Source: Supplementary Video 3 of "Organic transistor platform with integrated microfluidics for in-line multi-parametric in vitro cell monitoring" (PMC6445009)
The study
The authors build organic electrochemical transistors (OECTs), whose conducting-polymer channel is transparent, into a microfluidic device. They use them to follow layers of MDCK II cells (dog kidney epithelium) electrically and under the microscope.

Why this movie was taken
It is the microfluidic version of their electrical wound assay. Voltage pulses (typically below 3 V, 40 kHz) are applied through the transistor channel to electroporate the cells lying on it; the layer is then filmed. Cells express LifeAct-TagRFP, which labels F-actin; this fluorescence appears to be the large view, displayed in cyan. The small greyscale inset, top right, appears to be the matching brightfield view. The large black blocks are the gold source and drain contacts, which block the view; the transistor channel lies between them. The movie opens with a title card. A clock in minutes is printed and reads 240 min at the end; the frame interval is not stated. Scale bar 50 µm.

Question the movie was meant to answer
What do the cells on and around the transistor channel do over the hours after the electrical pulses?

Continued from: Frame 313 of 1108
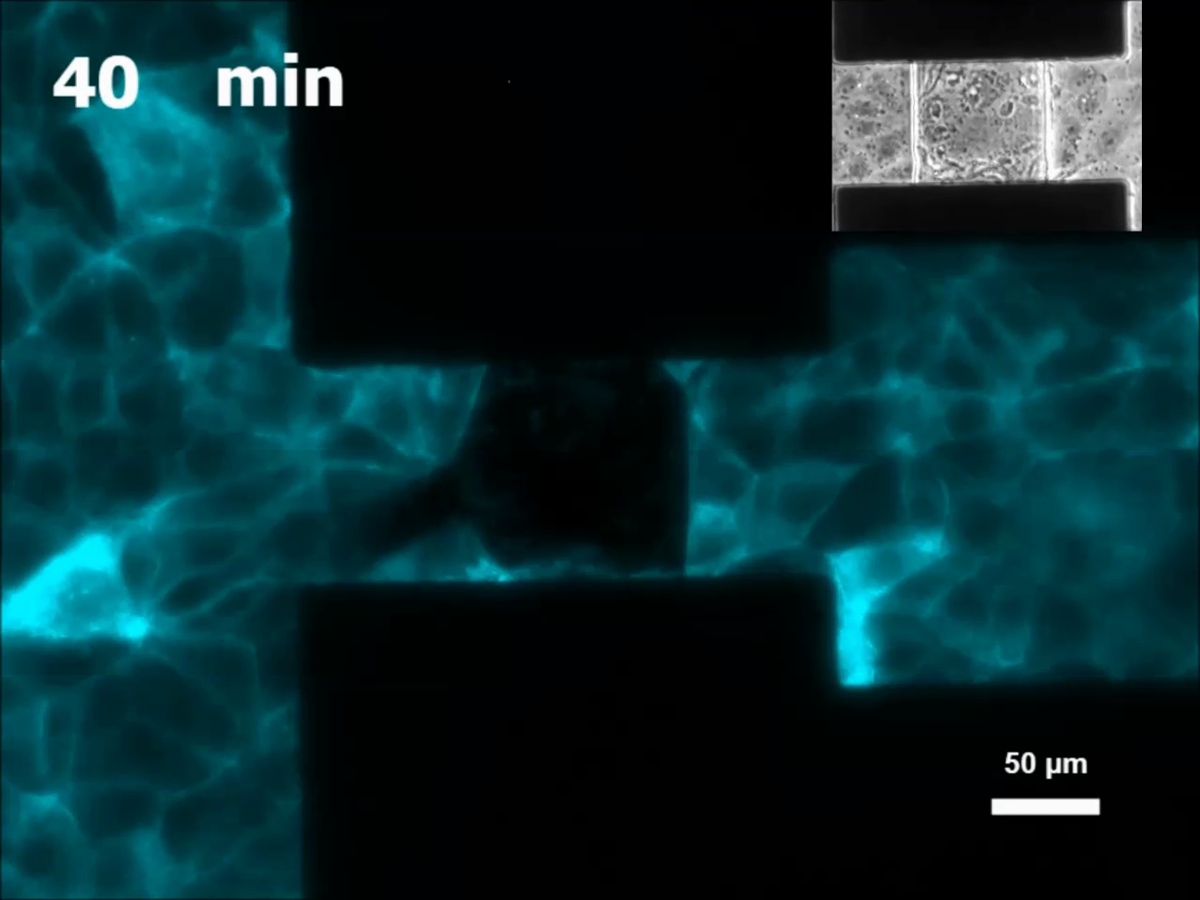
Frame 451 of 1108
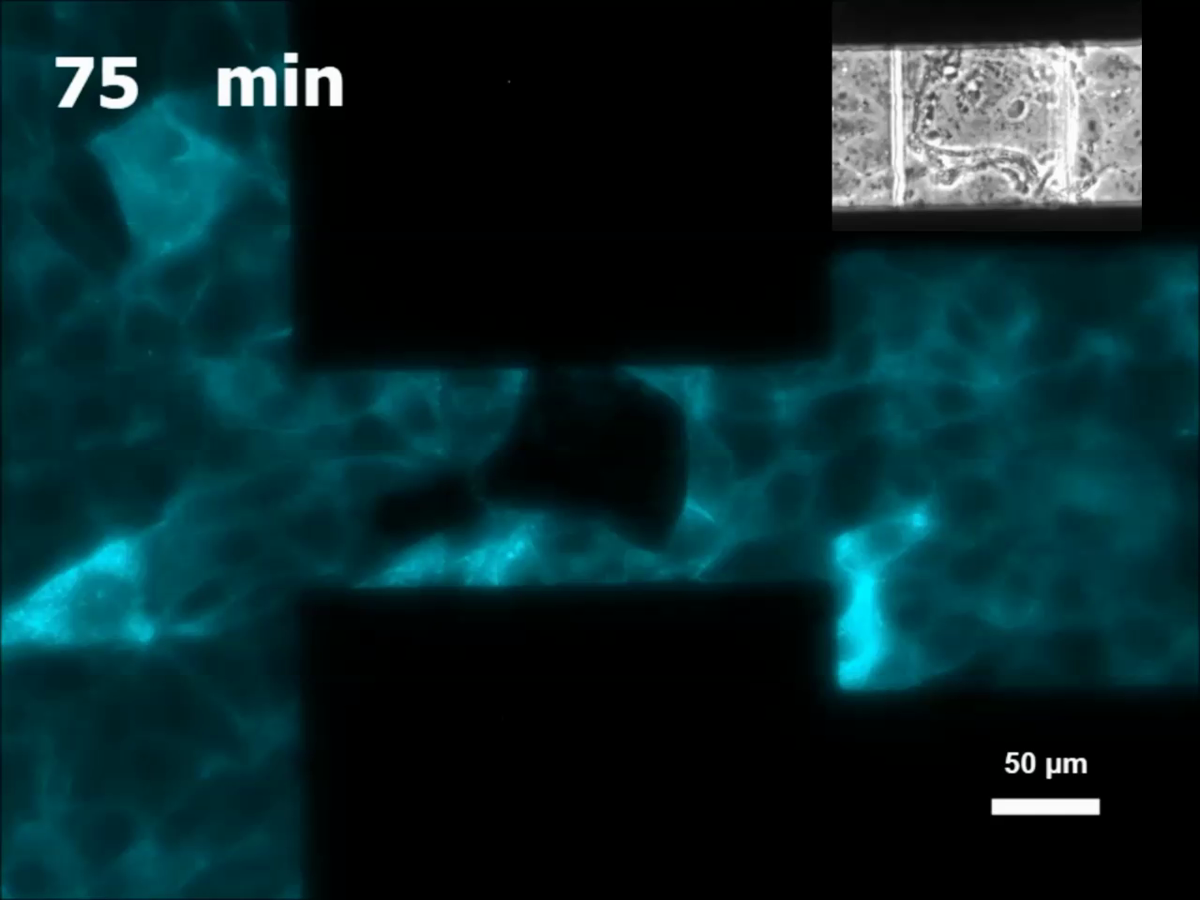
The cells along the lower contact have become the main repair front, confirming that survivors over the gold are joining in. Between 40 and 75 min their LifeAct-TagRFP strip widens steadily, from about 10 to 15 µm to about 35 to 40 µm over most of its length and less at the far end, and outlines now resolve within it. That is roughly 0.7 µm/min, and no remnant or focus shift would do this.

Brightfield shows the folded ridge moving inward with this front, with smoother, nucleated cells behind it. The ridge lies about over the leading part of the LifeAct-TagRFP signal, so the advancing cells are probably crawling beneath the dead layer and lifting and crumpling it, which would explain how they cross an occupied surface.

The front on the gap side gains nearly 20 µm beside the upper contact, and the gap narrows as flanking cells converge. In brightfield the gap is not bare: a flattened area with a granular, nucleus-like centre lies there, much like its living neighbours, which favours a cell lacking the reporter. Opposite, the pointed cell also extends, but the mid-margin stays where it stopped, a few micrometres inside the channel border, perhaps held by attached remains. This unevenness still favours crawling over a purse string. Blurrier junctions farther back suggest defocus rather than actin loss.

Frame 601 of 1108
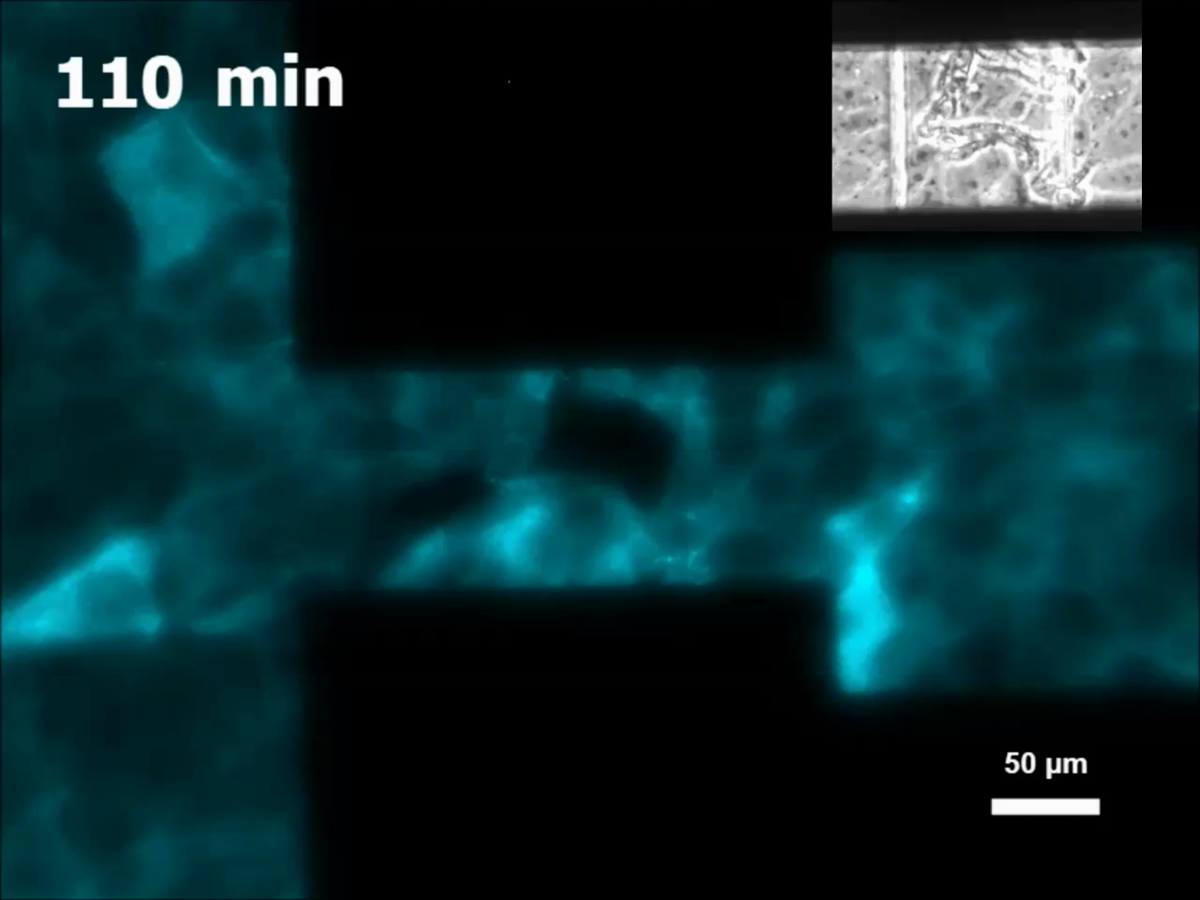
The repair has now closed in from every side, leaving an island of uncovered channel less than half its area at 75 min. Between about 90 and 110 min, cells spread in along the upper contact, mainly from its far corner but perhaps also from over the gold, and seal the last stretch of wound bordering metal. The lower front and the gap-side front each gain roughly 15 to 20 µm, about 0.5 µm/min, which is brisk beside the roughly 0.2 µm/min reported for MDCK sheet edges (PMC4831833).

The stalled mid-margin barely moves until about 90 min, then advances some 4 µm. In brightfield, the ridge moves farther inward and new folds appear near the upper contact and channel border. The dead cells are therefore probably crumpling as a connected layer; their loosening near the border may have freed that margin.

A purse string is now geometrically possible, but no continuous bright F-actin ring is visible, although defocus could hide a thin one. The elongated gap narrows and separates from the wound by 90 min, yet remains dark, so a non-expressing cell there is still likely.

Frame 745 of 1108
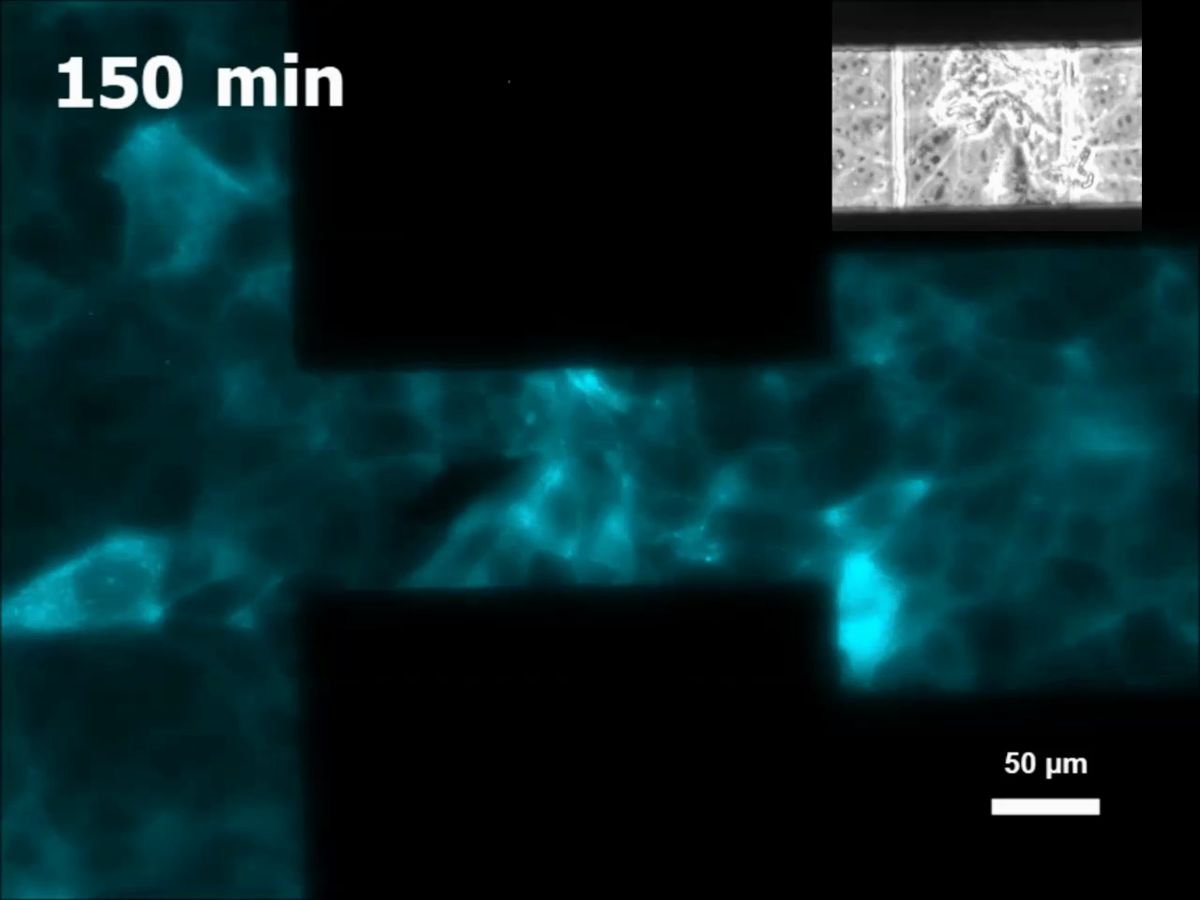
The repair fronts have met, and LifeAct-TagRFP-positive cells now cover the last bare island on the channel. Its short axis falls from about 35 µm at 110 min to 20 µm at 130 min, becomes a thin slit by 140 min and is gone by 145 to 150 min. Closing at roughly 1 µm/min in total, with both sides contributing, needs no more than the speed at which the fronts were already crawling.

The island shrinks faster across than along, as two opposed sheets meeting would produce. A dominant purse string would tend to round it, and no bright ring appears, although weak cable tension remains possible. F-actin becomes concentrated where the cells meet near the upper contact, perhaps at new junctions or overlapping lamellae; sharper focus exaggerates this. Covered does not yet mean resealed, because LifeAct does not report barrier function.

In brightfield, the dead layer remains as a crumpled heap, so cells have probably closed beneath it. The separate dark gap persists, making a non-expressing cell there more likely.

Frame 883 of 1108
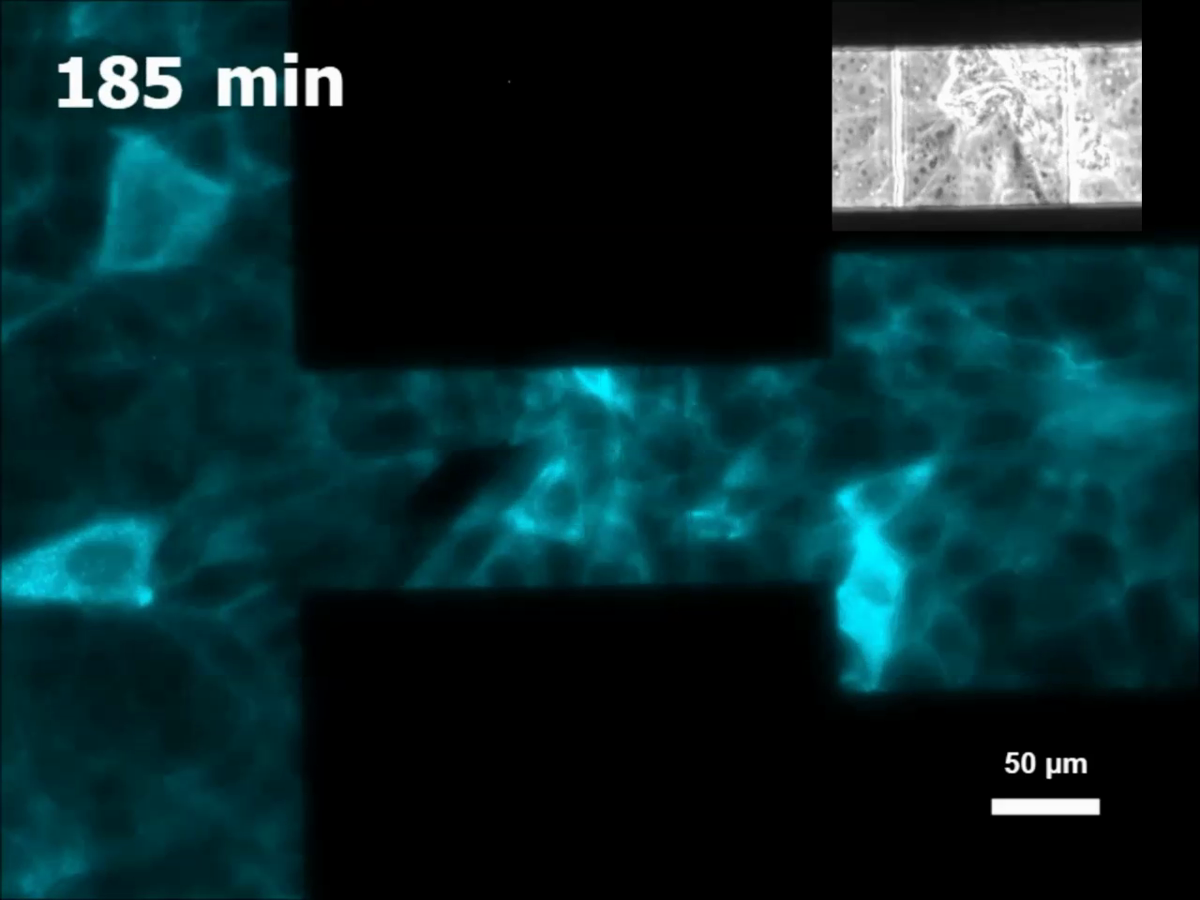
The repaired epithelium is settling from crawling into a cohesive sheet. On the channel, cells hold their places, and where the fronts met, LifeAct-TagRFP resolves from diffuse patches into cell outlines, including a triangular, F-actin-rich one. In other epithelia, contact suppresses lamellipodia while E-cadherin recruits cortical actin, so new junctions are probably maturing. Outlines also sharpen far from the wound, however, so better focus contributes, and barrier recovery remains untested.

Remodelling continues outside the wound. The very bright cell beside the lower contact, beyond the channel, extends a pointed end roughly 15 µm until it touches a second strongly expressing cell on its channel side. No bare channel demands this, so it suggests ordinary rearrangement within the sheet. Between 165 and 175 min, a very bright body about 17 µm across appears next to it, then as a hooked form, and last as a round body near the upper contact, a different place at each time point, and it is gone by 180 min. It is probably one or more shed, rounded cells or fragments drifting over the sheet, not a lasting change in it.

The separate dark gap changes little for 35 min while fully coated cells border it, which further favours a non-expressing cell over open substrate. In brightfield, the crumpled dead layer persists, with granular material beyond the channel border, so covering the channel has not required its removal.

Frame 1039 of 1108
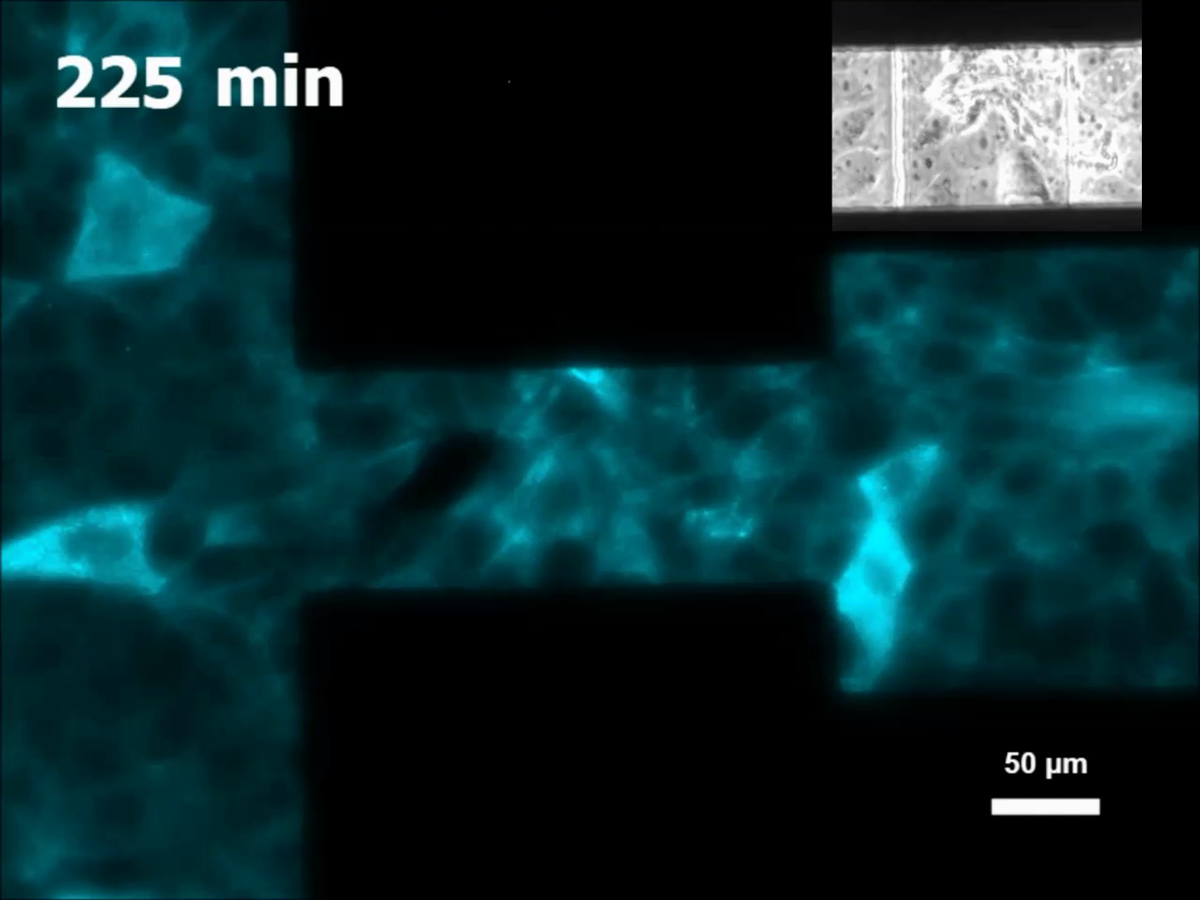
The repaired epithelium keeps maturing: on the channel, its cells relax from migratory shapes into a more regular sheet. The streaked cells between the dark gap and the lower contact gradually become shorter and more polygonal. The F-actin-rich triangle where the fronts met loses its sharp corners and its LifeAct-TagRFP signal evens out, probably as remaining protrusions retract and junctional tension balances, although focus contributes. A few bright actin patches persist, so remodelling is incomplete.

The dark gap is no longer static, but it is not closing. Its centre shifts roughly 8 µm, back from the channel and toward the upper contact: the channel-side tip withdraws while the opposite end extends, and its area grows somewhat, by up to about a third, rather than shrinking. A small hole being sealed should shrink, so this better suits a non-expressing cell moving with its neighbours, although focus and its soft edges limit the measurement.

Beyond the channel, the bright cell near the lower contact stops lengthening and draws its foot back from the contact edge, while another farther back shifts several micrometres within a continuous sheet. In brightfield, the crumpled dead layer remains, with smoother, nucleated cells beside it, so debris clearance lags well behind coverage.

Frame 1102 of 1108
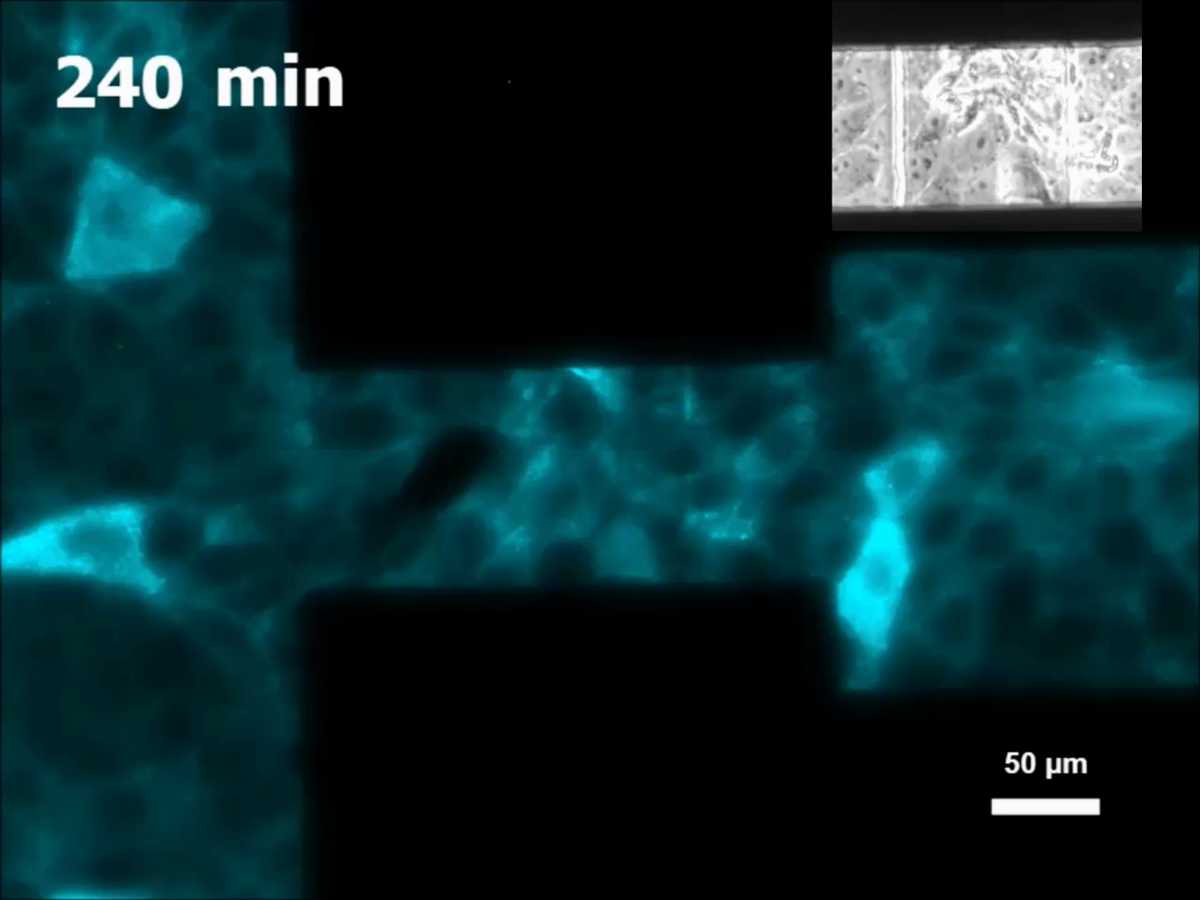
The epithelium ends the movie in a near-steady state: the channel stays covered and its cells hardly move. Their rounded nuclear shadows, ringed by LifeAct-TagRFP signal, stand out a little more clearly, and the F-actin-rich patch at the upper contact dims and shrinks slightly. Both suit slow settling of junctional and cortical actin, though focus could contribute. The dark gap barely changes in size or place, which suits a non-expressing cell seated in the sheet better than a hole still being sealed, but this remains unproven.

Near the lower contact, the bright structure narrows at its waist and shows a nuclear shadow on each side. It is therefore two strongly expressing neighbours in contact, with nothing in these frames to show that they arose by division.

In brightfield, the crumpled dead layer remains. Within 240 min, survivors around the channel and over the gold have restored cover by collective crawling, but neither debris clearance nor barrier recovery is shown.

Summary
MDCK II cells form a sheet joined by actin-anchored junctions. When a patch dies, its neighbours can spread into it while staying attached. At 0 min the channel already lacks LifeAct-TagRFP outlines, while compact bodies remain in brightfield, so the pulses probably killed these cells without detaching them. Cells outside the channel stay continuous.

From 5 to 15 min, neighbours edge in by 1 to 4 µm per 5 min, and between 15 and 20 min a cell beside the lower contact extends at about 1.4 µm/min before slowing. By 25 min the dead layer begins to wrinkle at the lower contact, and from about 35 min cells hidden over the gold join in there; their front then advances steadily at about 0.7 µm/min and is the main one by 75 min. In brightfield, a folded ridge, probably dead cell remains, travels inward on its leading edge. The uncovered area more than halves between 75 and 110 min, becomes a slit by 140 min and is covered by 150 min. Until 240 min, cells mostly hold position as their outlines become more regular. One separate dark gap persists.

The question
The movie answers this partly. Cells on the channel lose, and do not visibly regain, organised F-actin, and survivors around it and over the gold cover the patch by 150 min (frames 157, 232, 313, 451, 601 and 745). They then settle into a cohesive sheet that hardly moves by 240 min (frames 883 to 1102). Uneven, pointed fronts favour crawling. No continuous bright ring is seen, but a weak cable cannot be excluded: in the paper's companion wound movie without microfluidics, bright F-actin lines do run along the fronts, and focus is poorer here. In its companion movie with cytochalasin D, the wound stays open for 600 min, which supports closure that depends on actin but does not separate crawling from a cable.

Lethal poration remains an inference, because no pre-pulse view, viability dye or unpulsed control is shown. LifeAct does not measure barrier function, cell division was not resolved, and focus changes limit judgement of actin maturation.

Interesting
First, the dead layer seems to fold as one connected piece and remains as a heap at 240 min, probably above the new cells, since the ridge overlaps the leading edge of the LifeAct-TagRFP front. Adhesions between corpses may outlast death. I am moderately sure; confocal sections with a death dye and E-cadherin or matrix staining would test it.

Second, repair is uneven: cells at the lower contact lead, while one mid-margin gains a few micrometres by 25 min and then stalls until about 90 min. Metal edges could guide or shelter cells, or attached corpses could hold the margin back. The unevenness is clear, its cause is not. Varying contact geometry, and removing dead cells by flow, would separate these.

Third, the dark gap shifts but never closes, though coated cells border it for over an hour after the wound is covered. Between about 25 and 75 min, brightfield shows a flattened area with a granular, nucleus-like centre there, and after the gap separates from the wound its area does not shrink, so a cell lacking the reporter is the likelier reading, though unproven. Nuclear and membrane dyes would settle it, and a permeability tracer would show whether it leaks.

